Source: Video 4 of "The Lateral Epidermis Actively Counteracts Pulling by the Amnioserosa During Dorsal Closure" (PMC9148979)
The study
During dorsal closure, two sheets of lateral epidermis move toward the dorsal midline over the amnioserosa, a tissue of large flat cells. The authors use laser cuts, genetics and light-controlled contractility to study the mechanics of the two tissues.

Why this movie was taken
It tests acute interference in the epidermis during closure. The embryo expresses E-Cadherin-GFP (white), which outlines cells, and was injected with caged calcium (2 mM NP-EGTA, AM). A 375 nm laser was spot-aimed at epidermal cells one by one to release calcium, a method meant to activate myosin II and cell contractility. The red box appears to mark the targeted region; cells outside it were not targeted. Amnioserosa is at the top, lateral epidermis below; the epidermal border between them is the leading edge. Spinning disc, 100x objective; recording starts just after illumination. Clock 00:00 to 20:00 (min:s), about 10 s per frame judging by the clock. Scale bar 10 µm.

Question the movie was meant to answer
Do the targeted epidermal cells change shape, and does the nearby leading edge behave differently from the leading edge farther away?

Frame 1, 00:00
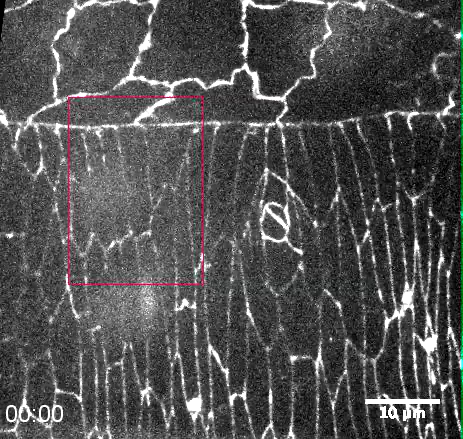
Two mechanically coupled tissues are closing the embryo's back. The amnioserosa cells, large and flat, pull on the epidermis through E-Cadherin junctions. From other work, their pulsed actomyosin contractions are a major driving force of closure (PMC4656187), while the lateral epidermis is stretched and resists; the actomyosin cable along the leading edge is dispensable for closure but keeps the edge smooth (PMC9553006). Here the epidermal cells are narrow and strongly elongated toward the amnioserosa, as expected for a sheet under dorsal-ventral tension, and the leading edge is almost straight, consistent with a taut border. The amnioserosa junctions are wavy in places, which suggests their contour length exceeds the distance between vertices. A small ring of junctions within the untargeted epidermis is probably a sensory organ.

Uncaged calcium should activate myosin II, probably through calmodulin and myosin light chain kinase, so the targeted cells should shorten and pull ventrally against the amnioserosa, holding back or retracting the edge nearby. At this first moment after illumination, the edge beside the targeted cells is still level with its neighbours, and no contraction is evident. E-Cadherin outlines there are faint and broken over a diffuse haze. Bleaching, focus or light-induced damage could explain that, so it cannot yet be read as junction loss.

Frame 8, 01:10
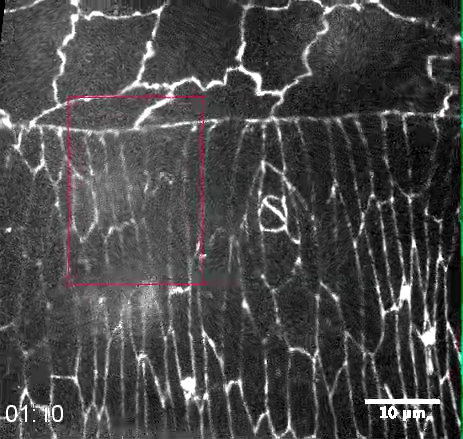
The targeted epidermis is now contracting along its dorsal-ventral axis, pulling in tissue from both ends. The leading edge beside it has bowed ventrally by a bit over half a micron, while the edge farther away crept slightly dorsally. Epidermal cells ventral to the box were drawn dorsally by about 2 to 5 µm, well beyond the roughly 1 µm shift of the sensory organ and distant cells. The first row of targeted cells shortened by roughly 15%.

The displacement built up progressively over about a minute, a pace that fits calcium-activated myosin II tightening the cell cortex, although myosin is not imaged here. The edge probably yielded less because the amnioserosa and actin cable resist it. The strong pull ventral to the box suggests that contraction extends below its border, where the haze also lies.

Several targeted-cell outlines are now more continuous, which weakens the case for lasting junction loss. A wound-like response to the ultraviolet light could still contribute.

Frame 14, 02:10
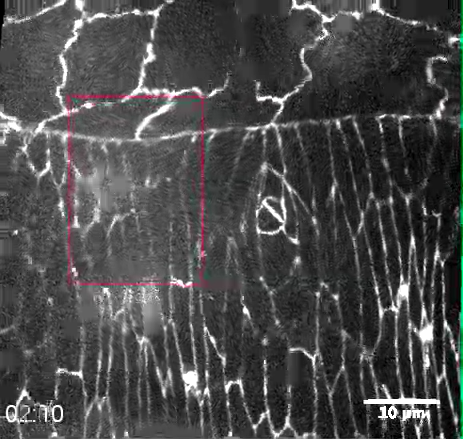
The targeted epidermis keeps shortening, and the leading edge is now clearly giving way. Beside the targeted cells the edge moved about 1.3 to 1.5 µm further ventrally over this minute, against roughly 0.5 µm farther away, while the sensory organ shifted by only about 0.2 µm, so the local retraction is about 1 µm and the bow has deepened. First-row targeted cells lost roughly another 10% of their length on the flank away from the sensory organ and 20 to 25% in the middle of the patch, the strongest shortening so far, while cells just ventral to them were drawn dorsally by up to about 2 µm.

The adjacent amnioserosa junction travelled ventrally with the edge by about 1 µm, which shows the pull crossing the tissue border rather than detaching it. Untargeted cells on both anterior-posterior flanks slid a few tenths of a micron toward the patch, so contraction probably acts in the plane generally, as expected if calcium activates myosin throughout the cortex. A gap has opened in an amnioserosa junction dorsal to the edge, but the stubs on either side keep their shape and do not spring apart, so a change in depth or video smearing is likelier than rupture.

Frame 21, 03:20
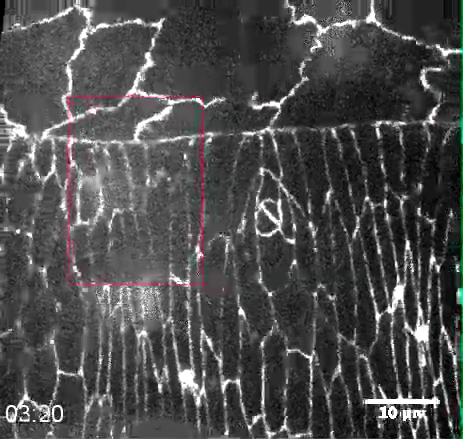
The targeted patch seems to be reaching a force balance: its shortening has slowed sharply, while the pull is now being felt more widely. First-row targeted cells lost only about another 5 to 10% of their length, the narrow central cells the most, and cells just ventral to the box moved dorsally by under 1 µm. The leading edge at the centre of the bow barely moved overall, reaching its lowest point near 02:50, whereas the edge beyond the sensory organ sank ventrally by roughly 0.8 to 1 µm, so the local bow became shallower. Retraction is therefore no longer confined to the edge beside the targeted cells.

Untargeted epidermis on the sensory-organ side slid toward the patch by about 0.5 µm, mostly in the last 20 to 30 s, while the opposite flank stayed nearly still. More dorsal amnioserosa junctions shifted ventrally by about 1 µm or more. Tension probably spreads through the junctions and the stiff edge cable, although whole-tissue drift could contribute. Targeted-cell outlines keep becoming clearer, so lasting junction loss looks less likely.

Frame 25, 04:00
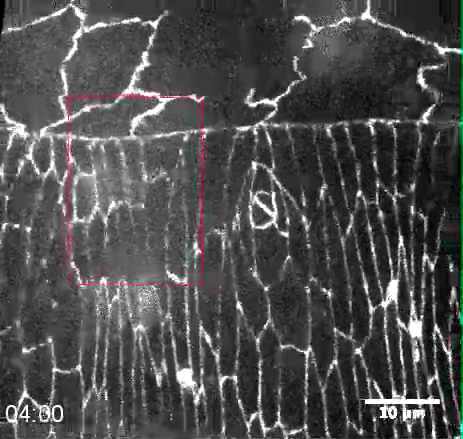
The targeted patch has stopped pulling the edge ventrally, and the amnioserosa side is starting to win back a little ground. The centre of the bow rose dorsally by about 0.4 µm and the edge toward the sensory organ by about 0.5 µm, while the farthest edge hardly moved, so the bow is slightly shallower but still present. Measurable first-row targeted cells changed length by no more than about 5%, so the cells hold their contracted shape rather than relaxing.

The sensory organ and cells ventral to the box all moved dorsally by a similar amount, about 0.7 to 1 µm. That points to a shared shift rather than local shortening, perhaps resumed closure or drift. Epidermis on the sensory-organ side slid another 0.7 µm toward the patch while the opposite flank stayed nearly still, but amnioserosa junctions moved the same way, so contraction alone is not proven.

E-Cadherin outlines now show several end junctions inside the patch, so adhesion appears intact. These show some cells there to be very short, making earlier first-row lengths approximate.

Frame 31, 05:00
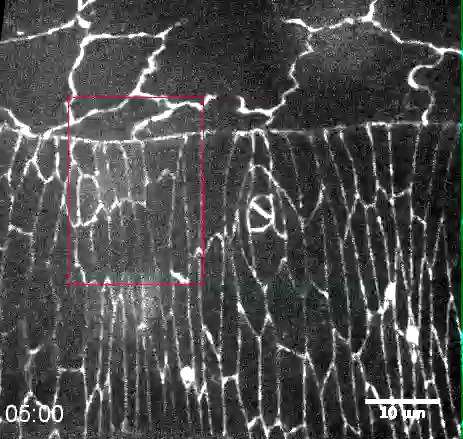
The targeted patch stays contracted against the amnioserosa and its narrow central cells are still tightening, while the dorsal recovery of the edge has not lasted. The edge beside the patch sank again by about 0.4 µm and the edge around the sensory organ by 0.7 to 0.8 µm, with the farthest edge moving less. The "winning back" I described at 04:00 therefore looks like a brief fluctuation around a force balance.

First-row cells on the flank and the wide cell kept their length, but the central ones lost about another 0.7 µm (8%). Their end junctions and the cells just ventral to the patch rose by about 0.3 µm while the sensory organ and distant epidermis sank by about 0.5 µm, so a shared shift cannot account for it.

Both flanks now slid toward the patch: the sensory organ by about 0.3 to 0.4 µm, and the opposite, previously still flank by about 0.5 µm. Convergence from both sides is harder to explain by uniform drift and fits sustained in-plane tension, although the patch itself narrowed little.

Amnioserosa junctions dorsal to the patch moved ventrally by about 1 to 2 µm, more than the edge, so the cells between shortened. They may be contracting in their own pulses as well as being pulled. Compression makes the exact timing of the smaller shifts uncertain.

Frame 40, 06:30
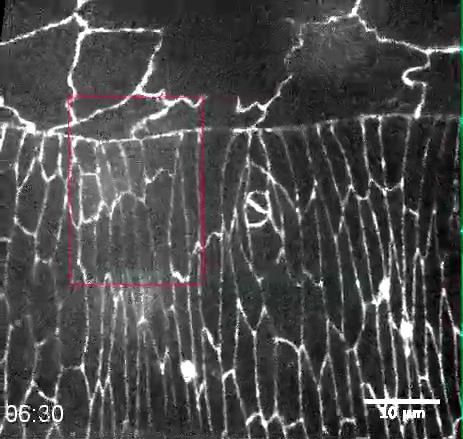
Closure now appears to be advancing again in the untargeted epidermis, while the targeted cells keep holding back their stretch of leading edge. The farther edge moved dorsally by about 0.8 µm, mostly after 05:40, and the sensory organ by about 0.7 µm, yet the centre of the bow stayed put. The bow therefore deepened because the neighbouring edge advanced. Uniform drift would not produce this difference.

The patch is probably maintaining myosin-driven tension or a stiffened cortex. Its first-row cells remain short, and one or two central ones may have shortened by up to another 1 µm, while the patch's ventral end barely moved. Dorsal to it, amnioserosa junctions regained about 0.8 µm, so the amnioserosa cells there lengthened between a moving dorsal side and an anchored edge, which fits a pulsing tissue.

Epidermis on the sensory-organ side slid 0.5 to 0.8 µm toward the patch, but amnioserosa junctions above it moved nearly 2 µm the same way, so amnioserosa contraction may contribute. More continuous E-Cadherin outlines further support intact adhesion.

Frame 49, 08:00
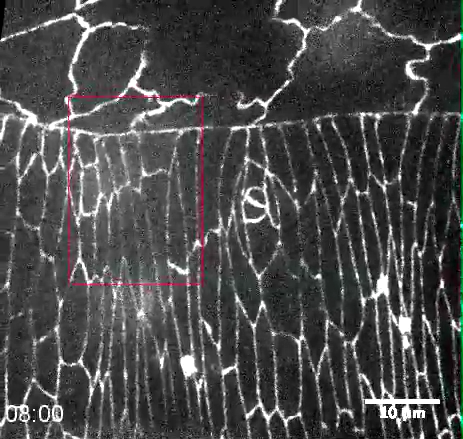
The targeted patch is now being carried dorsally as a short, still contracted block. The centre of the bow rose by about 0.7 µm, much of it after 07:30, while the edge beyond the sensory organ advanced about 0.4 to 0.7 µm. The bow is therefore a little shallower but remains.

The patch cells are not relaxing: first-row end junctions moved dorsally by about 1 µm, slightly more than the edge, so these cells kept their length or lost up to another 0.5 µm. The patch's ventral end followed by about 1 µm, against 0.5 to 0.7 µm for the sensory organ and epidermis ventral to it. Some shared drift is likely, but the patch moved more.

The upward pull may come from the amnioserosa. One cell dorsal to the patch narrowed along its dorsal side by roughly 2 µm, and its ventral vertex rose over 1 µm, consistent with a contraction pulse. The anchoring I described at 06:30 was thus temporary, although the shortening persists.

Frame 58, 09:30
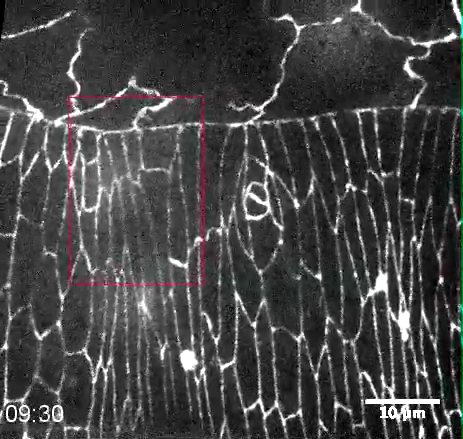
The targeted cells still hold back their stretch of leading edge while closure continues around them, and some of them are still shortening. The edge beyond the sensory organ advanced dorsally by about 0.6 to 0.8 µm, mostly before 09:00, but the centre of the bow rose only about 0.3 to 0.4 µm, so the bow persists and may be slightly deeper. The narrow central first-row cells lost about 0.7 µm (10%) as their end junctions rose faster than the edge, whereas the wide cell and the small flank cell kept their length.

Shortening is also continuing deeper in the patch. On the flank away from the sensory organ, its ventral end moved dorsally by about 1.2 µm, more than the sensory organ (about 0.4 µm). Untargeted cells just ventral to that corner moved dorsally and inward, and the neighbouring edge slid toward the patch by 0.5 to 1 µm, which fits sustained in-plane tension, probably from myosin.

Amnioserosa junctions dorsal to the patch faded from view, perhaps through defocus or compression. Their neighbouring vertices barely moved, so this is not evidence of rupture.

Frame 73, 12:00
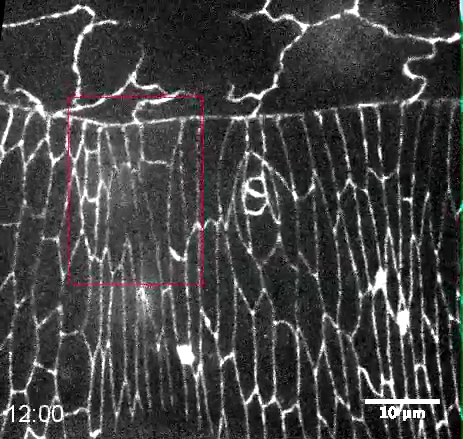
The leading edge is now advancing almost as one unit: the centre of the bow and the edge near the sensory organ each rose about 0.9 µm, and the farthest edge about 0.6 to 0.8 µm. The bow persists, so the targeted cells keep their earlier deficit without holding the edge back further.

The patch itself is still shortening, which strengthens the suggestion at 09:30. The patch's ventral corner on the flank away from the sensory organ rose nearly 2 µm, and untargeted cells beyond it by 2 to 2.5 µm. Ends of the small and central first-row cells rose about 1.4 µm, faster than the edge, so these cells lost another 0.5 to 0.7 µm, whereas wider first-row cells kept their length. Gradual movement fits sustained contraction, probably myosin-driven, but ventral cells below the sensory organ also rose about 1.5 µm, so broader tissue flow may contribute.

Beside the patch, an amnioserosa cell's contact with the edge narrowed by roughly 1 µm, perhaps through its own contraction. Parts of the amnioserosa junctions that had faded came back in their old places, joined to the same vertices, which favours a change in focus over rupture. A stretch of the junction between the patch and the sensory-organ side is still out of view, so continuity there is not shown.

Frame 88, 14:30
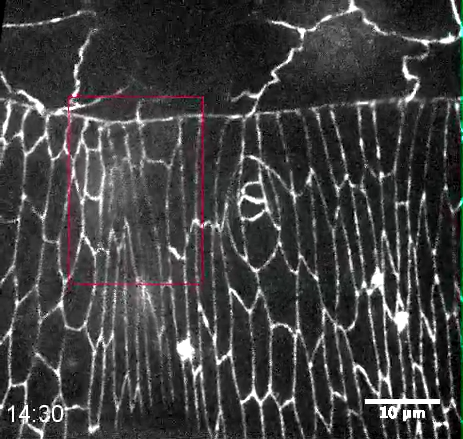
Closure has nearly paused, yet the targeted epidermis is still shortening in its deeper part. Until about 14:00 the leading edge barely moved. The bow's centre then rose about 0.3 µm, similar to the small shifts elsewhere, so the bow persists at about the same depth. First-row targeted cells kept their length.

Deeper in the patch, pointed cell ends rose progressively by roughly 2 µm or more, and the ventral corner away from the sensory organ by almost 1 µm, while the end junction on the sensory-organ side stayed put. The sensory organ itself shifted ventrally by about 0.6 µm, so the broader dorsal flow I considered at 12:00 cannot explain this rise. Sustained, uneven contraction, probably myosin-driven, fits better, although clearer outlines may exaggerate the distance.

Amnioserosa junctions dorsal to the patch faded again after about 13:40, as did some farther away. The edge did not recoil, so a change in focus or tissue depth is likelier than rupture.

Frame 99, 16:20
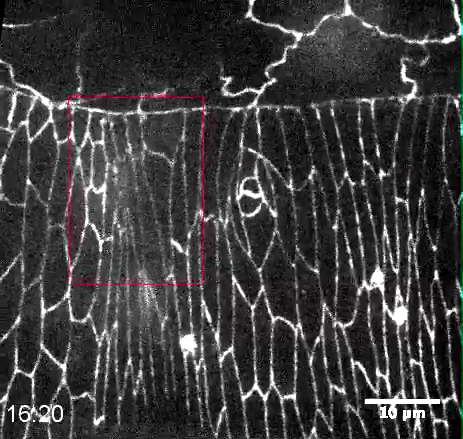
The leading edge is advancing again beside the targeted patch, but its immediate neighbours are rising with it, so this is not a local release of the patch. The bow's centre moved dorsally by about 1.2 µm, fairly steadily, as did the edge on the flank away from the sensory organ; the edge near the sensory organ rose about 0.8 to 1 µm and the farthest edge only 0.3 to 0.4 µm. Such a gradient along the border points to tissue-wide tilt, or to the amnioserosa pulling harder on that side. The bow looks shallower against the farthest edge, yet it still lies about 0.8 µm deeper below its near neighbours than at the start.

The patch is not relaxing much. First-row ends rose mostly with the edge, leaving cell length nearly unchanged, though one wide cell lengthened by about 0.5 µm or more on its sensory-organ side. Deeper ends rose by 1 to 1.5 µm, so the deep shortening noted at 14:30 has largely given way to transport of the patch as a block. Its ventral corner still moved inward by up to about 1 µm, but part of that shift is shared with the rest of the patch, so the evidence for residual in-plane tension is modest.

The amnioserosa junction meeting the edge near the sensory organ shortened end to end by more than 1 µm and kinked strongly, consistent with a contraction pulse there that helps pull the edge dorsally.

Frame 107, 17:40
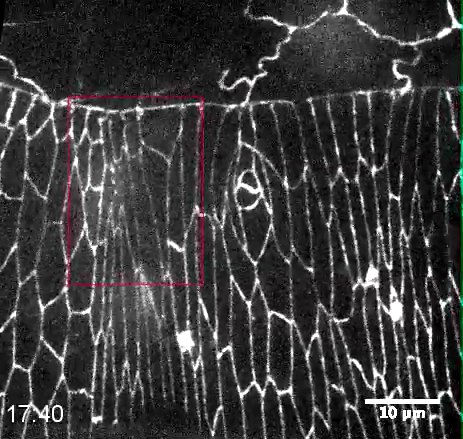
The uneven advance of the leading edge has now reversed along the border: the epidermis beyond the sensory organ is closing, while the patch and both stretches of edge next to it lag. The edge beyond the sensory organ moved dorsally by about 0.7 to 1 µm, progressively, against about 0.3 to 0.4 µm at the bow's centre and also on either side of the patch, and about 0.6 µm above the sensory organ. This undoes the opposite gradient seen at 16:20, so tissue tilt probably explains part of both. The bow keeps its depth below its near neighbours, which means the patch still holds back its stretch but is not holding it back more.

First-row targeted cells did not shorten; the wide one lengthened by a further few tenths of a micron on its sensory-organ side. Deeper, a vertex at the patch's border away from the sensory organ rose about 1 µm, but the neighbouring end junction and the one near the opposite side stayed almost still, so the evidence for renewed deep shortening is weak.

The sensory organ rose about 0.7 µm, slightly more than the edge above it, so the cells between were slightly compressed. Epidermis on that side slid 0.3 to 0.7 µm toward the patch, but amnioserosa vertices moved similarly and the opposite flank shifted slightly away from it, which favours a shared tissue shift over convergence.

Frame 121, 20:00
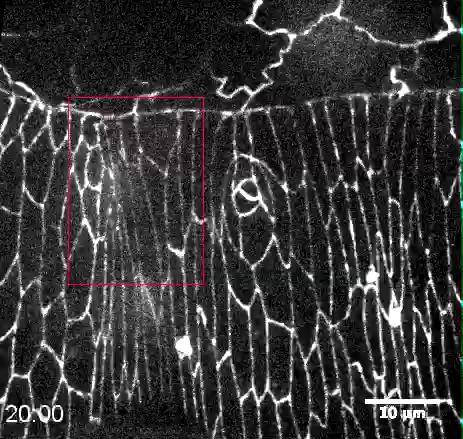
The leading edge is giving ground again, beside the targeted patch and on both sides of it. The bow's centre sank ventrally by roughly 0.6 to 0.8 µm, mostly after 19:10, and the edge toward the sensory organ and on the opposite flank by 0.8 to 1 µm, while the farthest edge moved much less. The patch is not simply pulling harder. The sensory organ, some ventral cells and nearby amnioserosa vertices sank similarly, so a lull in amnioserosa pulling or tissue tilt probably contributes. Because the near neighbours fell at least as far, the bow is now shallower against them, and the lagging stretch of edge has widened toward the sensory organ.

The first row no longer behaves uniformly. One wide cell lengthened by about 1 µm (roughly 15%), mainly between 18:00 and 18:50, before most of the edge's retreat, suggesting partial relaxation or stretch from below. On the flank away from the sensory organ, a deep junction rose by 0.6 to 0.8 µm as the edge fell, so cells there shortened further.

Amnioserosa junctions dorsal to the patch reappeared only faintly, in their old arrangement, which again argues against rupture. The edge beside the patch still lags the farther edge at 20 minutes: targeted cells shortened early and locally delayed closure, consistent with calcium-induced contractility, although ultraviolet wounding remains unexcluded.

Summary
Dorsal closure balances amnioserosa pulling, transmitted through E-Cadherin junctions, against resistance from the stretched lateral epidermis. Calcium uncaging appears to have tipped this balance locally. Between 00:00 and 03:20 the targeted first-row cells shortened by roughly a quarter on the flank and 40% in the middle of the patch. They pulled their leading edge ventrally by about 2 µm and drew deeper epidermis dorsally. Nearby amnioserosa junctions followed, so the tissues stayed coupled.

From about 03:20 to 05:00 the edge fluctuated around a new force balance. Closure then resumed, and by 08:00 the short patch was being carried dorsally as a block. The amnioserosa probably powered this, since some of its cells showed pulse-like shape changes. Shortening did not stop: the narrow central first-row cells went from about 9 µm at 03:20 to about 6 µm at 12:00, some 60% below their starting length, and the deeper patch shortened unevenly, while the wide first-row cell held its length. After 14:30 the edge tilted back and forth along the border, rising first beside the patch and then farther away. By 20:00 one wide cell had lengthened and the edge beside the patch still lagged. Epidermal E-Cadherin outlines became more continuous during the movie, which argues against lasting loss of adhesion.

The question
Yes to both parts: targeted cells shortened along the dorsal-ventral axis, and the nearby edge behaved differently. Comparing 00:00 with 03:20 shows the shortening and the local bow; the farther edge retreated only about half as much. By 20:00 the bow's centre lay only about 1.5 µm dorsal to its start, against about 3 µm for the farther edge and 2 to 3 µm on the opposite flank. The lag was no longer confined to the patch, because the untargeted edge between it and the sensory organ had advanced about as little.

The movie answers this clearly for shape and edge position, but only partly for mechanism. Calcium, myosin and force are not imaged, tissue drift and tilt affect small shifts, and the movie includes no caged-calcium-free illumination control to exclude ultraviolet wounding. In other work, laser wounding of this epidermis itself triggers a calcium wave across many cells (PMC3629559).

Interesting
First, shortening was uneven and long-lasting. Central first-row cells shortened until about 12:00, and deep cells on the flank away from the sensory organ were still shortening after 14:00, possibly through sustained myosin activity, a stiffened cortex or a wound response. I am fairly sure of the persistence but not the cause. Imaging calcium and myosin reporters together, with ultraviolet-only and myosin-inhibited controls, would test this.

Second, the amnioserosa just dorsal to the patch progressively lost its junction signal, with partial returns at 12:00 and 20:00 and no edge recoil, while the amnioserosa farther along the border stayed sharp. The tissue there may bend or sink out of focus as it is pulled. Confidence is moderate that the fading is local and low for the cause, because adhesion loss or bleaching is not excluded. Z-stacks with a membrane marker would distinguish these.

Third, the probable sensory organ's internal junction changed from a straight diagonal at 00:00 to a more transverse one at 14:30 and a curved one at 20:00. Its cells may be rearranging through differentiation or tissue strain. I am moderately sure of the change. Lineage markers and unperturbed embryos would separate these explanations.

